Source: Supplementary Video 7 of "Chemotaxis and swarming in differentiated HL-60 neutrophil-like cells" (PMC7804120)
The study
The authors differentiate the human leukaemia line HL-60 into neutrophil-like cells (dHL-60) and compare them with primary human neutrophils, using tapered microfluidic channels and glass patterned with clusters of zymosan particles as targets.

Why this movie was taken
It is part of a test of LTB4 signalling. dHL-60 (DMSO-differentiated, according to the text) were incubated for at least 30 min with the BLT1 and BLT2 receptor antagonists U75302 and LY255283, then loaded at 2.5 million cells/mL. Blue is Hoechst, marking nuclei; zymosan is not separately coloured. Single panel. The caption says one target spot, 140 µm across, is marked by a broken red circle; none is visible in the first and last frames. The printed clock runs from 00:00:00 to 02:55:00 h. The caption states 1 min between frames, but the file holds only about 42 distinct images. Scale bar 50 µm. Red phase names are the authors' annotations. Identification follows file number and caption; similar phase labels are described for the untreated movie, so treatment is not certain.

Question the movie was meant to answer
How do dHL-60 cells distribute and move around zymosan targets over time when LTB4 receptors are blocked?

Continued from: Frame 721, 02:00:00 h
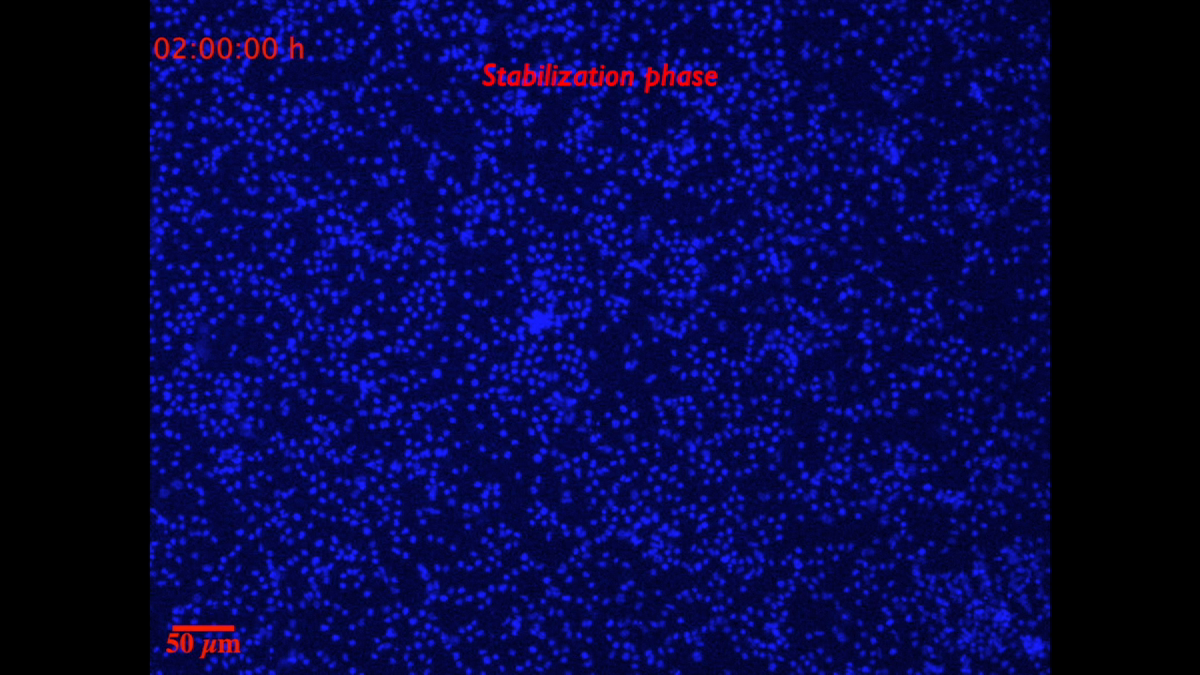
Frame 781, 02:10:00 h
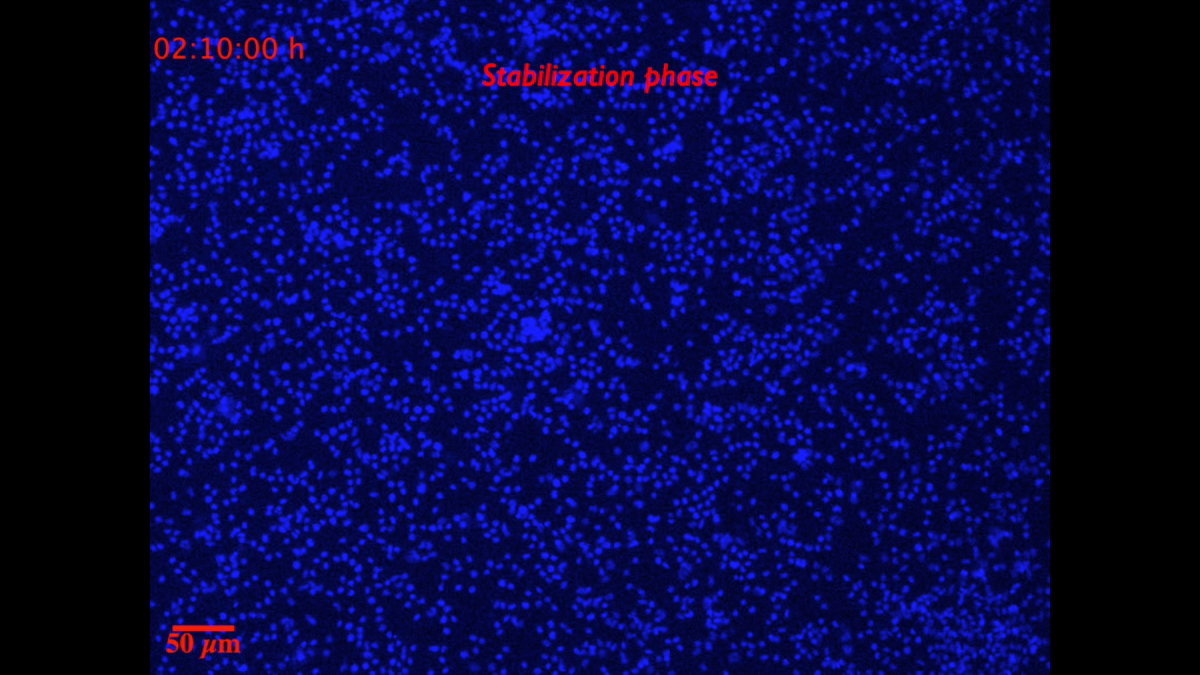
The dHL-60 cells in the mid-field knot are being retained rather than recruited in growing numbers. The knot keeps its place and stays about 25 µm across, but its outline changes. It loosens at 125 minutes, with Hoechst-marked nuclei crowded along one side, then is compact again by 130, when that fringe has thinned. The growth I saw to 120 minutes has therefore stalled. A core probably adheres to a particle or to itself while peripheral cells come and go, which argues against an escalating LTB4 relay.

The corner cluster persists as a loose, roughly 100 µm patch, but its edge focus weakens at 125 and is no longer distinct by 130. That makes stable anchoring or a fixed mass of dying cells there less likely, although the cells may have moved out of view or focus.

Elsewhere, small groups rearrange without field-wide convergence. Local retention seems to outlast recruitment, as BLT1/BLT2 blockade would allow but does not uniquely explain.

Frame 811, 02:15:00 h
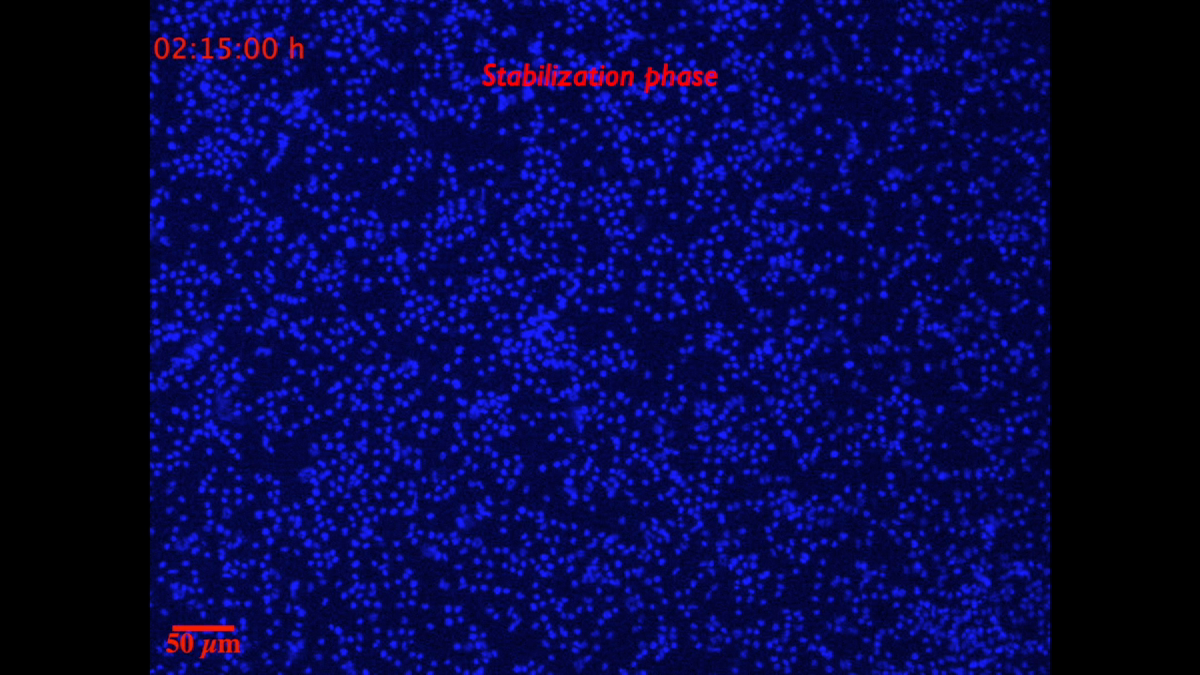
The dHL-60 cells are still reshuffling around a few retained groups, with no turn toward mass recruitment. Mid-field, the knot keeps its position, and a loose fringe of separate Hoechst-marked nuclei now surrounds its core, widening the group to roughly 50 µm. At 130 minutes that fringe was thin, so the edge gains and loses cells within minutes while something at the centre, probably a particle or an adherent clump, keeps holding them. The stall I described may be fluctuation rather than an end to recruitment.

The corner cluster remains a loose patch about 100 µm across without a dominant focus. Small groups near the upper edge break up, while others form elsewhere, including a short file of closely spaced nuclei in the upper left. In neutrophils and *Dictyostelium*, secreted attractants can line cells up head to tail, but a single frame cannot separate streaming from chance contact or drift. Without field-wide convergence, a weakened LTB4 relay remains plausible but unproven.

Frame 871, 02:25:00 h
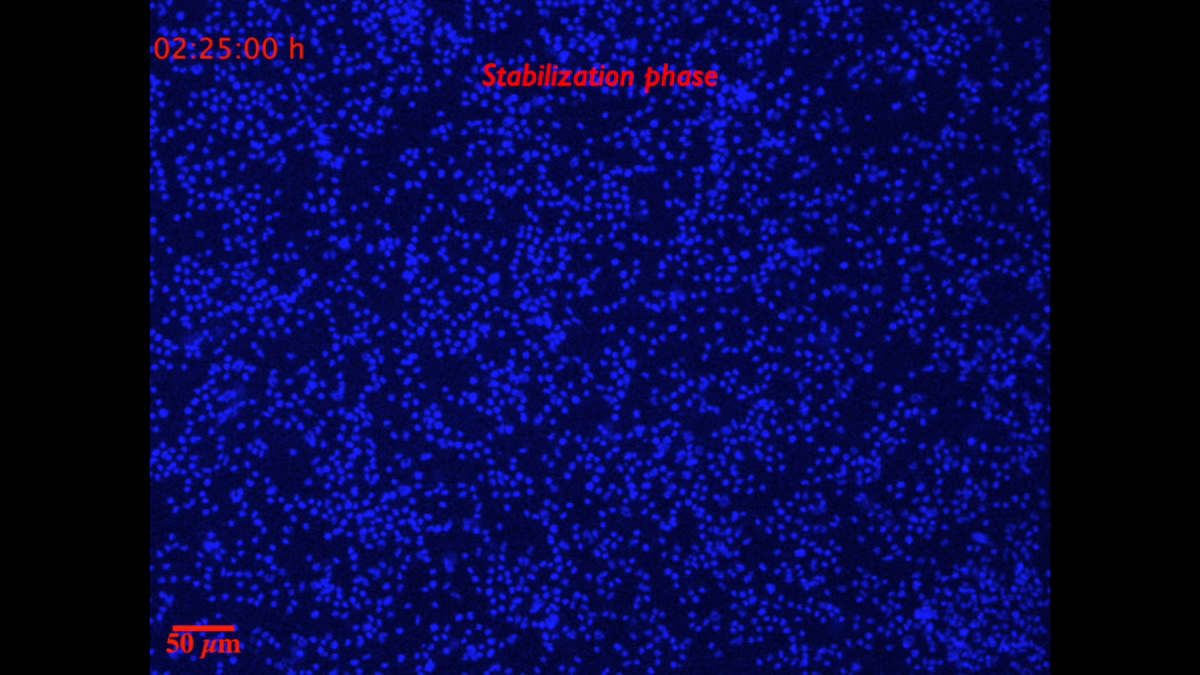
The dHL-60 cells are letting go of the mid-field knot, while the corner cluster holds. At 140 minutes the knot's Hoechst-marked nuclei have thinned into a narrow column, and by 145 only small, loose remnants lie near the site. Clumps had occupied this spot, shifting only slightly, since about 75–80 minutes, so cells were retained there for about an hour, with their most compact phase at 120–130. Their dispersal weakens my suggestion of a particle or firmly adherent clump. Reversible cell-cell adhesion, or a local attractant that ran down, fits better, and dispersal also argues against a mass of dead cells.

The corner patch is still roughly 100 µm wide, with a small bright focus now at its inner border. Its countable nuclei reach about 1.6–1.7 times the density elsewhere, slightly more than before, so it may still gain cells slowly. It alone has lasted as a sizeable gathering for over an hour, as expected if zymosan lies there.

In the upper field, a new file of nuclei leads toward a compact clump, while the earlier upper-left file has gone. Streaming is possible, but so is chance alignment. Groups that form and dissolve without escalating are compatible with a blocked LTB4 relay, though not specific to it.

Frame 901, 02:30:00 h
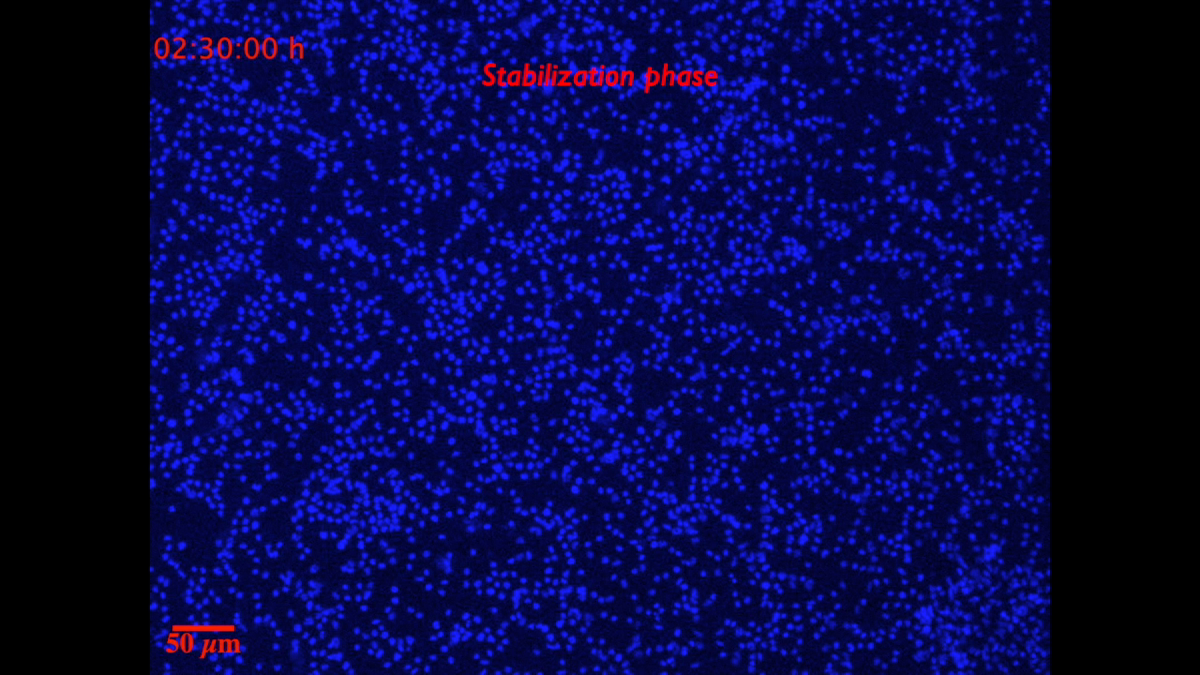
The dHL-60 cells keep exchanging neighbours across the glass, and only the corner cluster stays recognisable as a sizeable gathering. In the upper field, the file of Hoechst-marked nuclei has scattered by 150 minutes, while a smaller, looser remnant of the clump it led to stays within about 10 µm of its place. My streaming suggestion loses support, since a sustained attractant source should have kept drawing cells in. Differentiated HL-60 cells typically crawl several micrometres per minute, enough to erase such a file in 5 minutes, and nuclei show no displacement common to the field that would point to drift.

The corner patch remains about 100 µm wide and still runs out of view. Its inner-border focus stays in place and is only slightly looser, while nuclei remain crowded across the rest, so some retention is local within a broad zymosan area. A small clump has also formed just above the patch. A loose group in the lower left looks denser, perhaps a passing gathering. No wider convergence appears, as a weakened LTB4 relay would allow.

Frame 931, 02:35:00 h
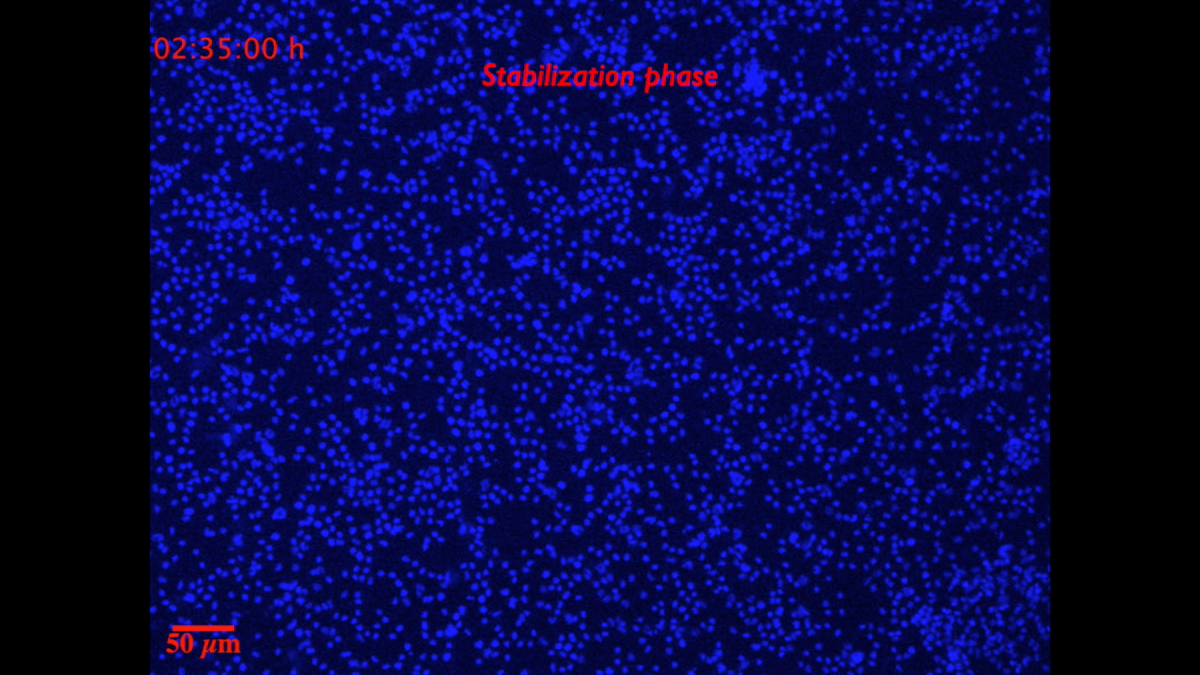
The dHL-60 cells are regathering in small clumps while the corner cluster holds and rearranges, so turnover continues without escalation. The clump near the upper edge is compact again, about 20 µm across and within 10 µm of the loose remnant seen at 150 minutes. Some cells were thus probably held together while others left and returned. Another knot of roughly 25–30 µm has appeared near the edge of view, above the corner cluster. Cells crawling together could form it within 5 minutes, but a drifting clump that landed would look the same.

The corner patch keeps its footprint of about 100 µm. Gaps have opened between its nuclei and the inner-border focus has spread out, but it contains no fewer countable nuclei than at 150 minutes, so cells are being redistributed rather than lost. The lower-left group has spread out, supporting a passing gathering. None of the sites draws in the surrounding population, as a weakened LTB4 relay would allow.

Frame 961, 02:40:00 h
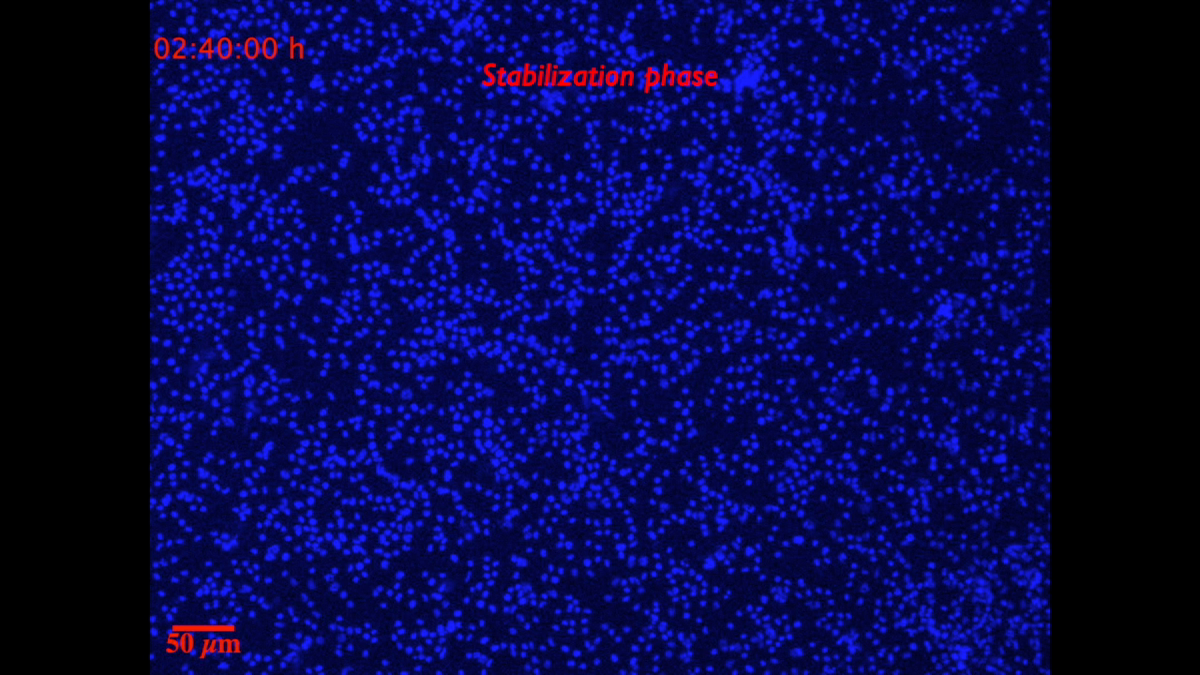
The dHL-60 cells are still trading neighbours faster than they recruit, and only a few sites hold their members. The compact clump near the upper edge stays in place and widens slightly to about 25–30 µm, with crowded Hoechst-marked nuclei still hard to separate. A clump has been at or near this spot since 145 minutes, so local adhesion or a weak attractant probably retains cells there, though the mid-field site also held cells for about an hour before they dispersed.

The knot above the corner cluster has come apart. A similar clump now lies roughly 130 µm away, too far for a group to have crawled in 5 minutes at typical dHL-60 speeds, so it is probably a separate gathering, unless a loose clump drifted.

The corner patch keeps its footprint of about 100 µm, with crowding patchy but not clearly thinner. Mid-field cells form short curved files around sparse gaps without converging, which fits transient contacts and, if the antagonists are present, a weakened LTB4 relay.

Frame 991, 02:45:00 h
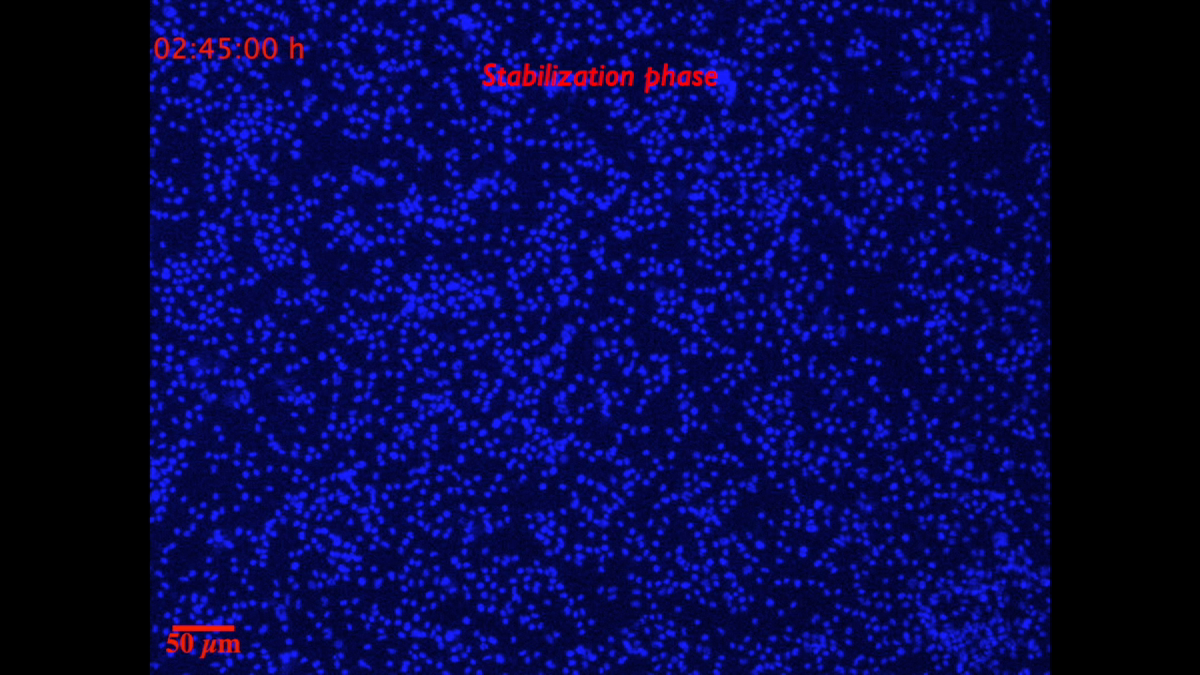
The dHL-60 cells are drawing into broader, looser groups with clearer gaps between them. Left of mid-field, a loose band of Hoechst-marked nuclei has tightened within 5 minutes into a patch roughly 70 µm long, and another group has filled in near the upper left. Nearby cells could supply both by crawling a few cell lengths, guided by brief adhesion or a short-range attractant, though chance crowding remains possible.

The upper-edge clump is still compact but lies about 20 µm from its former position, so it probably shifts as a group rather than sitting on a fixed particle. The printed label covers part of it, so its size cannot be judged. The compact clump above the corner cluster has loosened into separate nuclei.

The corner cluster keeps its footprint, with nuclei now crowded more toward its lower part, which supports continued internal turnover around probable zymosan. The population is patchier but shows no common convergence point, compatible with a weakened LTB4 relay without demonstrating one.

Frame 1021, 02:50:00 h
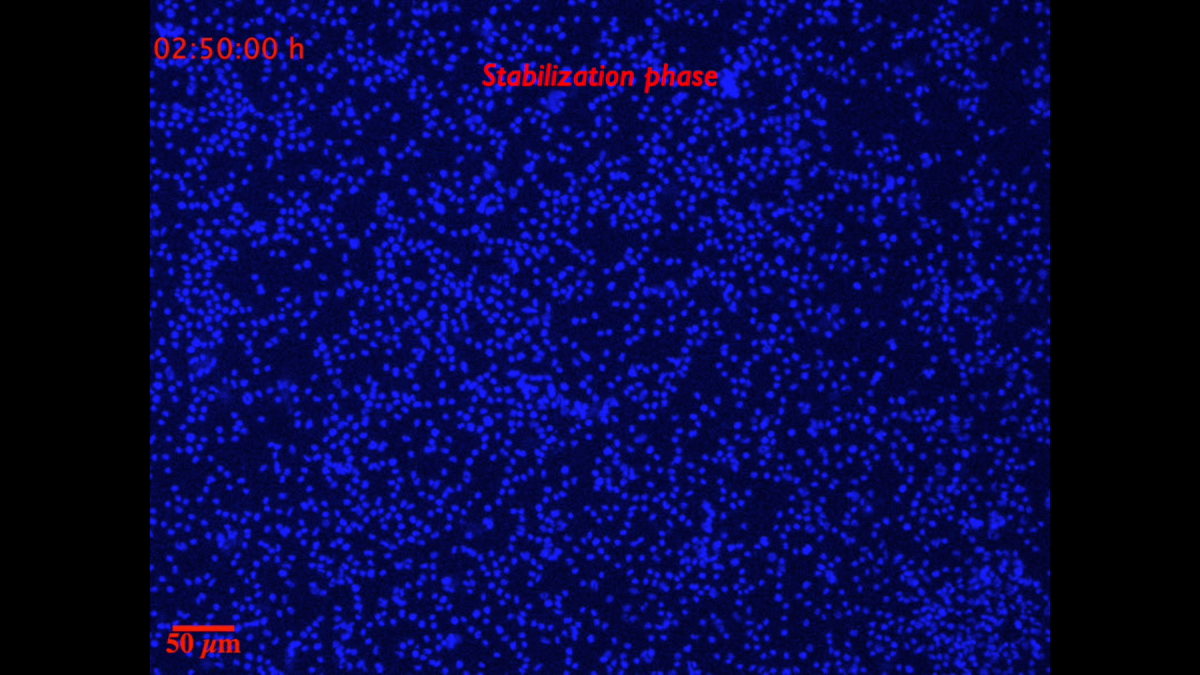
The dHL-60 cells are undoing the gatherings of the last interval, so those contacts were brief. Left of mid-field, the 70 µm patch of Hoechst-marked nuclei has come apart into a broad, loosely spaced population, and a crooked file about 70 µm long now lies below it, near mid-field. Two faint blurred spots in the left half keep their positions while the sharp nuclei around them are rearranged, and no common displacement is found across the field. That argues against bulk movement and favours crawling, although uneven local flow could still carry some cells. The new file may be streaming, but earlier files did not last.

The upper-edge clump is compact and has moved less than 10 µm, after about 20 µm in the previous interval. Its cells are probably held by one another, with slow or halting movement of the whole clump.

In the corner cluster, crowding has evened out and shifted back upward within the same footprint, supporting continued turnover around probable zymosan. Retention without wider convergence still fits a weakened LTB4 relay, but slow or short-range chemotaxis would look similar.

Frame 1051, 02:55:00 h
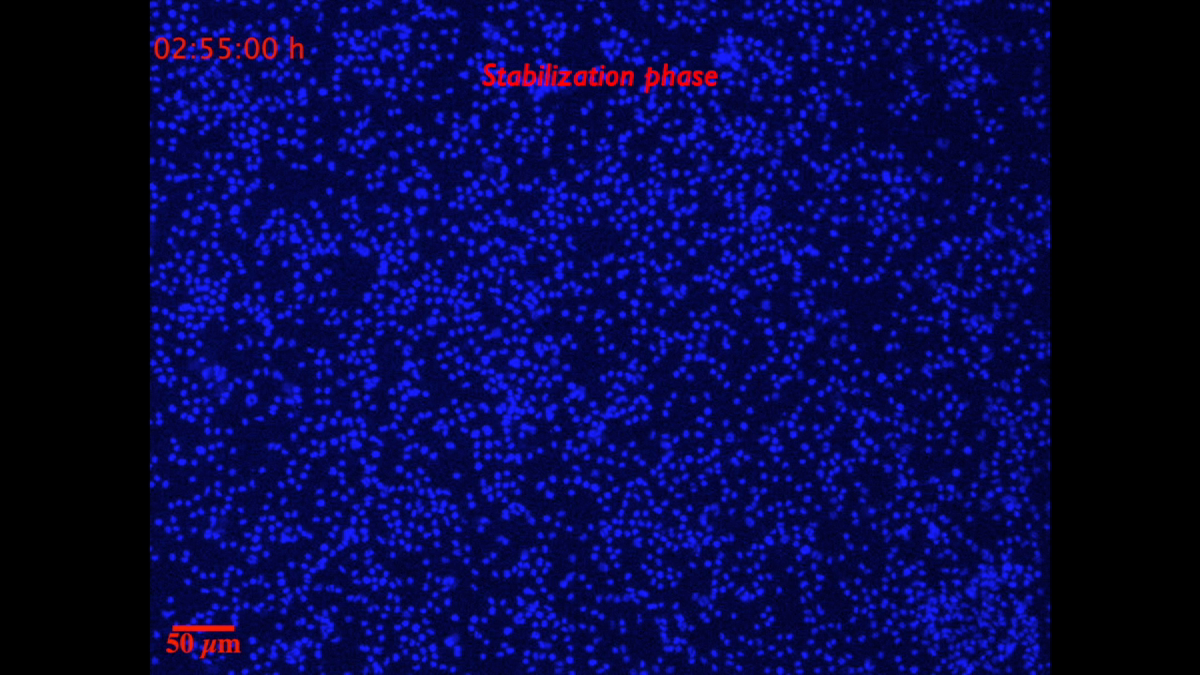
The dHL-60 cells end the movie as they have spent the last hour: one retained cluster among cells that keep changing neighbours. The crooked file near mid-field has broken into loose groups of Hoechst-marked nuclei, so sustained streaming is unlikely. The upper-edge clump is looser and lies about 25 µm from its last position. Having now lasted about half an hour while wandering, it is more likely cells adhering to one another than cells anchored on a fixed particle.

At the left, a ring-shaped nucleus and a faint blurred spot stay put while the nuclei around them rearrange. This supports crawling by individual cells over bulk flow; the ring-shaped nucleus may belong to an adherent or dying cell.

The corner cluster keeps its footprint of about 100 µm, with about one and a half times the nuclear density found elsewhere, and with no wider convergence or clear depletion zone around it. Capture on probable zymosan thus persists without becoming a large swarm. The authors' untreated recording, where four dense masses nearly fill their targets, makes a blocked LTB4 relay a reasonable explanation. With single recordings and a target cut off by the edge of view, slow or short-range chemotaxis is not excluded.

